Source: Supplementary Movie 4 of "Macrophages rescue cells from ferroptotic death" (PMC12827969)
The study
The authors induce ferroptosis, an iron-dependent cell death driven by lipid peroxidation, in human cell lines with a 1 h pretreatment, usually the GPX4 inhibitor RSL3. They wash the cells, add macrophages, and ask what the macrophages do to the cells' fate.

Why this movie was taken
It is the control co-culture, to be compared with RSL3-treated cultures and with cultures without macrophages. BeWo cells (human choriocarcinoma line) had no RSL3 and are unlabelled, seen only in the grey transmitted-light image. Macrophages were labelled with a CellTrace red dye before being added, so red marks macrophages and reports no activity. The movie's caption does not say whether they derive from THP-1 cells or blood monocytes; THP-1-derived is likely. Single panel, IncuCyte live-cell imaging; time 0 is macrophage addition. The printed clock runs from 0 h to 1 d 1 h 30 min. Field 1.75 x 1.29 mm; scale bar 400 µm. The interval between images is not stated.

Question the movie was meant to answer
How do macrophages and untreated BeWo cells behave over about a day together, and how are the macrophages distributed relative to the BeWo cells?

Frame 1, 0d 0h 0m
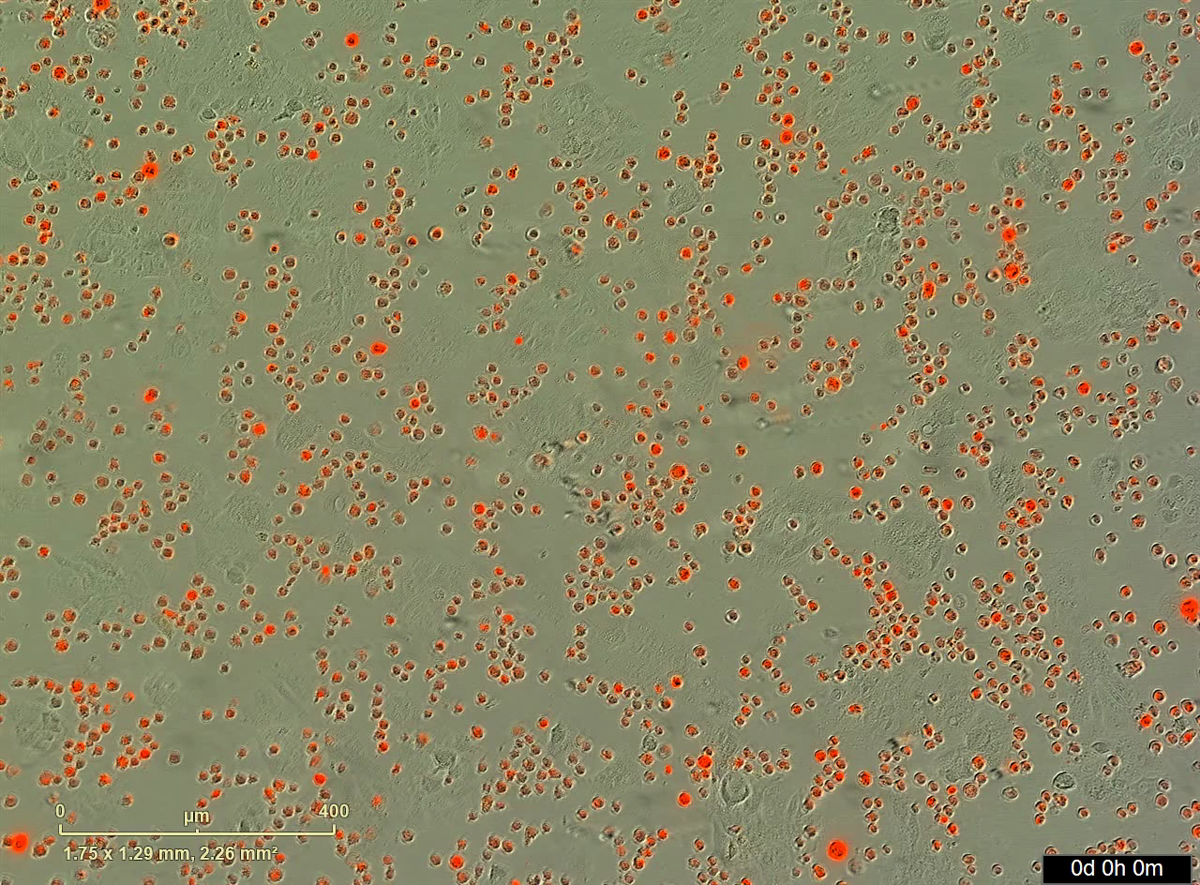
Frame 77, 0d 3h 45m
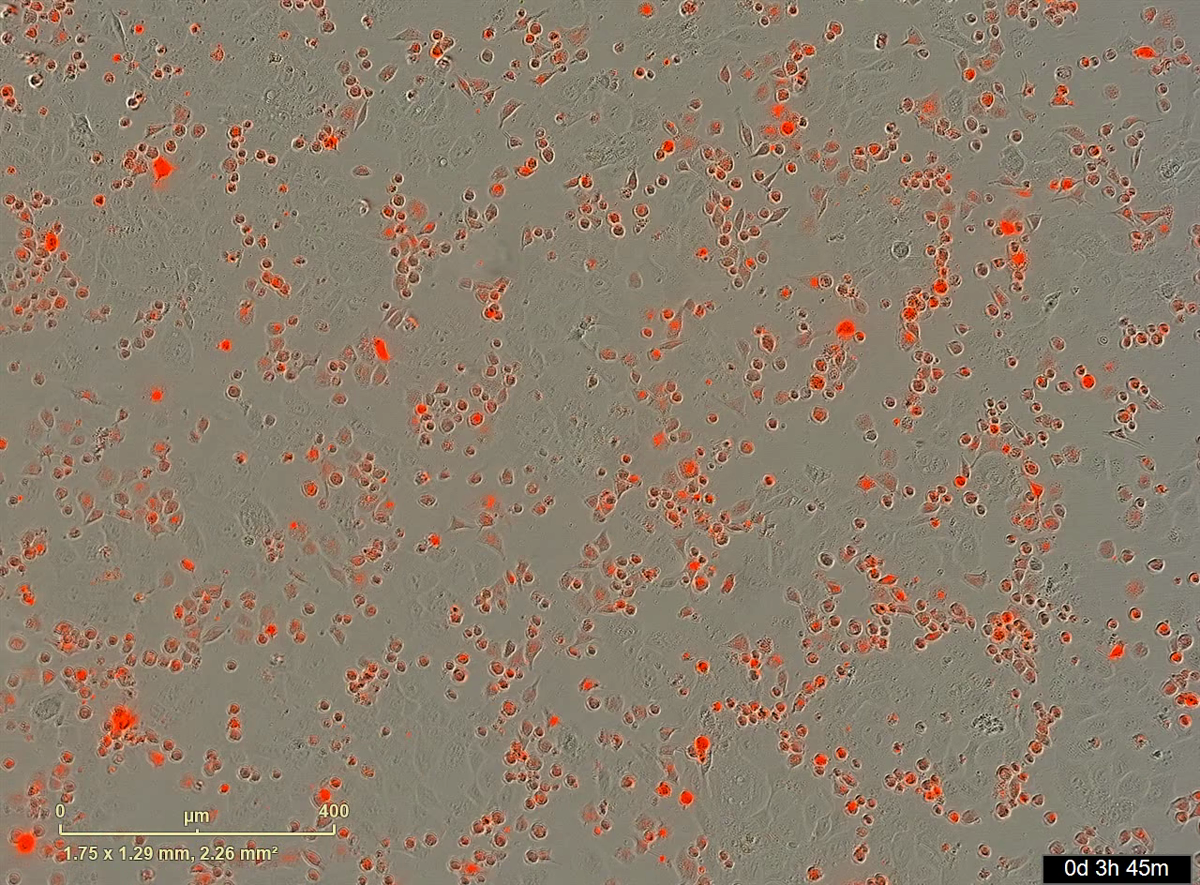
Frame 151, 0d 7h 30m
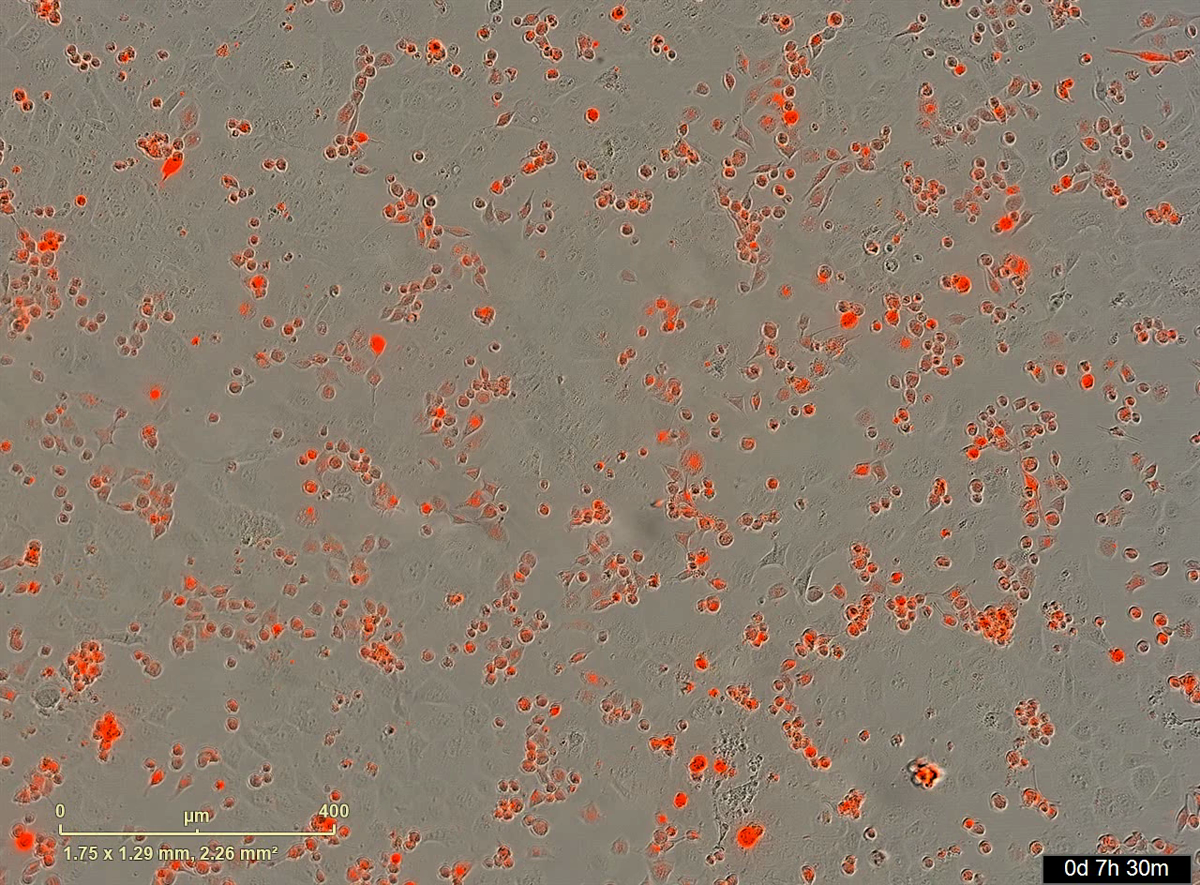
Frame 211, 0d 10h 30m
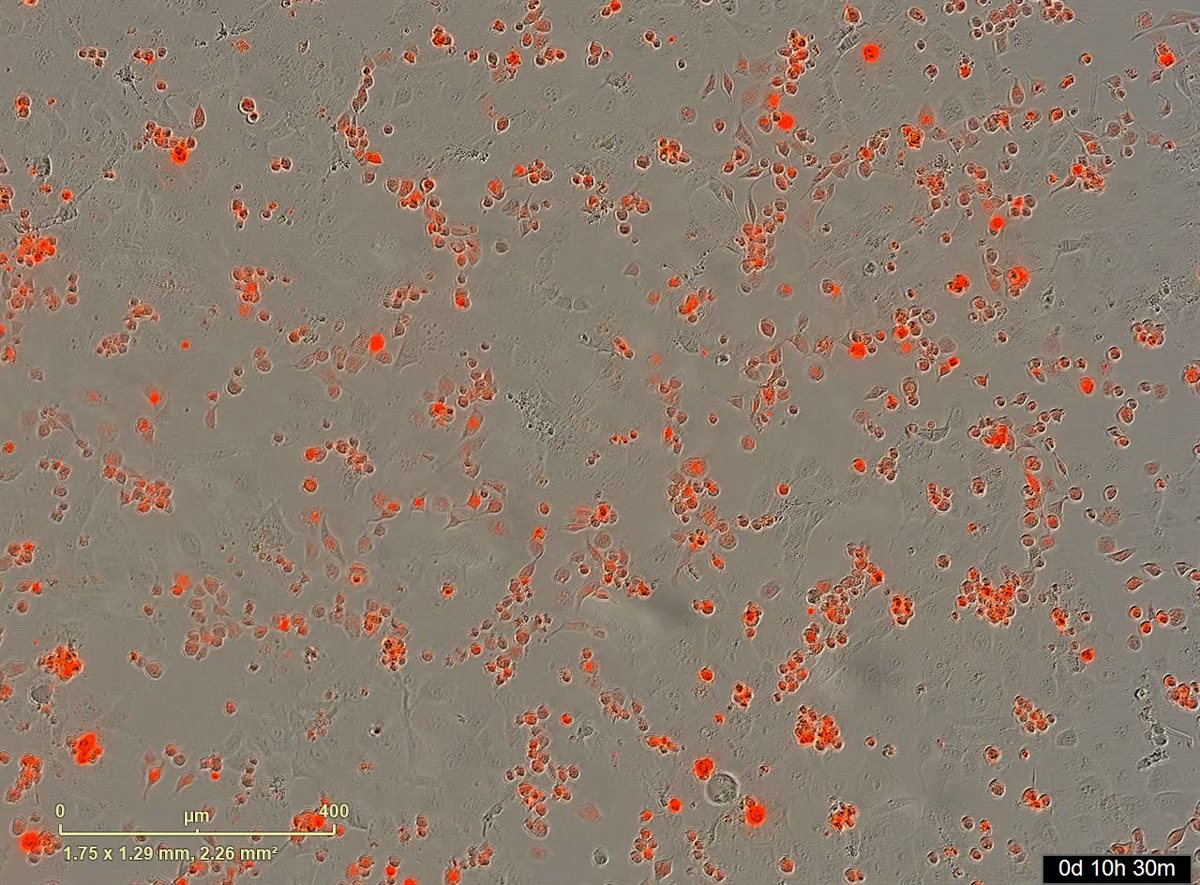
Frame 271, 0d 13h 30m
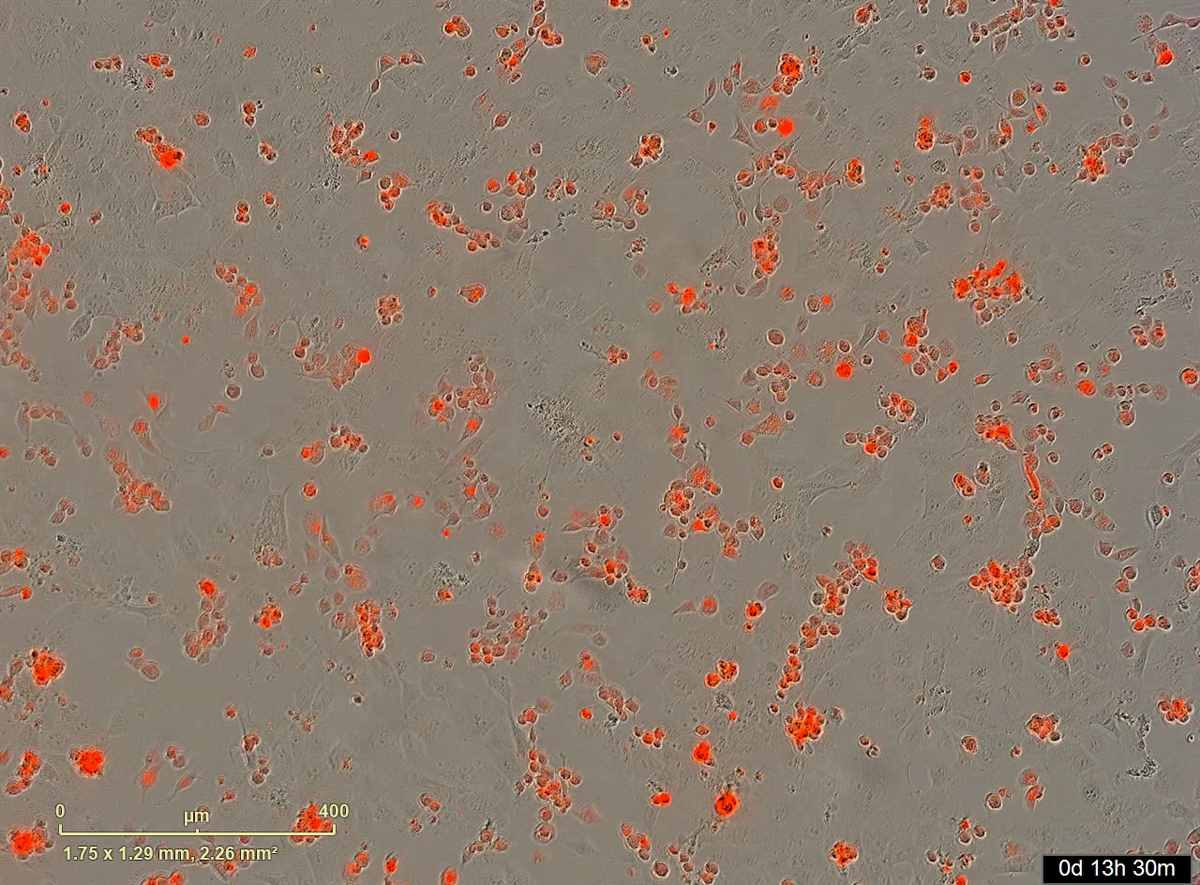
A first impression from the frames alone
Macrophages condense from dispersed cells into compact aggregates without any induced ferroptosis. Seen: scattered round macrophages and loose chains become separate dense clumps with wide gaps. By the earlier measurements, separate labelled groups fall from about 660 to about 370 by 7 h 30 min, and large groups rise from about 19% to about 56% of labelled area by the end. The background does not predict this in a control, and the earlier comparison found weaker clustering in the RSL3 culture. Inference: macrophage self-adhesion may exceed their grip on healthy BeWo cells, while dying cells or debris may hold macrophages apart. Single fields and different starting layers limit the comparison.

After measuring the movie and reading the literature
Macrophages clump up over healthy, untreated cells
In one filmed field, macrophages added to healthy placental tumour cells drew together over a day into compact balls, more than in one field of drug-injured cells; why they did so is untested.

What could not be tested comes first: there is no macrophage-only well, no second control co-culture, no BeWo label and no adhesion test. The cause is therefore open.

What is seen is solid for one field. Movie 4 holds 35 distinct images at 45-min steps. Red macrophages start as an even scatter with loose chains and end as compact balls. Groups fall about 2.4- to 3.6-fold depending on threshold, and large clumps come to hold about two thirds of the labelled area. The median gap to the nearest macrophage more than doubles. Close-up, strings shorten into balls and balls merge with tethers between them. Dye falls 21-27%, so a part of the fall in group number may be dimming or loss, but the grey image shows the same balls.

The single RSL3 co-culture, Movie 7, starts with nearly the same number of groups and clumps less on most measures. One measure, area-weighted size at the low threshold, does not separate the two. One field each cannot tell treatment from a well difference, and the control may have had more BeWo cover.

I tested one prediction of the reader's idea, that macrophages should leave BeWo ground. On a texture map from about time 0, control occupancy of BeWo-like ground, relative to smooth ground, halves by 3 h 45 while RSL3 falls less. But the control started lower, and by the end the fold-fall was about equal. Maps made at the same time show no avoidance, and the end map shows the opposite sign. The texture proxy may fail near macrophages, but I cannot show it. Sorting by unequal adhesion is my best guess, at about 0.45, with corralling by spreading BeWo and simple self-aggregation as live rivals. That debris holds macrophages apart was not tested.

The paper already reports the main fact: macrophages "adhered in clusters on both control and ferroptotic cells". Fig. 3 shows large control clumps and scattered RSL3 macrophages, without remark on the difference in what I read. The Fig. S4 pictures could not be opened. THP-1 macrophages also aggregate in rotation culture (PMC11582132).

So the finding is real but largely in the source. What is left is a measured time course and an unremarked difference between two single fields. Replicate wells with macrophages alone and labelled BeWo would decide whether that difference, and its cause, are real.

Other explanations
1. Corralling: spreading healthy BeWo colonies sweep macrophages into gaps (about 0.2). For: texture cover in Movie 3 grows 0.45 -> 0.60. Against: it barely moves in the first 3 h 45 (0.45 -> 0.46), when control occupancy falls fastest; balls contract along tethers. Not excluded: BeWo may spread differently with macrophages.

2. Intrinsic self-aggregation of replated THP-1 macrophages, BeWo not needed, damped in RSL3 by debris or residual drug (about 0.2). For: such cells aggregate in rotation culture (PMC11582132); RSL3 field also clumps; same-time maps show no avoidance. Against: the early change on the t0 map. Needs a macrophage-only well.

3. Well-to-well difference as the reason control exceeds RSL3 (cannot be excluded, about 0.4 for that difference alone). Macrophage number nearly matches (768 vs 780 components), but the control shows more textured cover (0.93 vs 0.83) and a different starting occupancy.

4. Artefact of display, bleaching or focus (under 0.05): the grey image shows the same balls.

'Dying cells or debris hold macrophages apart' was not tested. RSL3 macrophages overlap textured ground more at 7 h 30 (r +0.12 vs +0.03), but this may be macrophage texture.

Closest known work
Nearest, opened: PMC12827969 (source). Same: macrophage clusters on control and RSL3 cells, with control clumps pictured. Left as new: only the measured time course and the control > RSL3 difference, in one field each.
PMC11582132 (opened, abstract passages): PMA-treated THP-1 macrophages form aggregates in rotation culture. Same cell type and outcome; differs in forced suspension and no partner cells.
Not opened (search openings only, leads): PMC11357281 macrophage spheroids on water-repellent surfaces; PMC5340403 adhesion-cohesion balance in organoid self-assembly; PMC6589087 fibrosarcoma cells repelled by epithelial cells sort out; PMC8185102 TLR2 recognition of ferroptotic cells.

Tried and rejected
25-um neighbour counts: near random because peaks merge in clumps. Area-weighted size at threshold 20: crowded cells join early, no control-RSL3 difference in fold-rise. Raw local texture: swamped by halos, replaced by masked texture, which does register island growth in Movie 3. Absolute BeWo cover in Movies 4 and 7: not trusted. Later texture maps: weaker or absent avoidance, counted against the sorting reading. Matching Fig. 3 to Movie 4 by eye: failed, no registration run. My earlier wording that RSL3 weakens avoidance was withdrawn, as the end fold-change is the same.

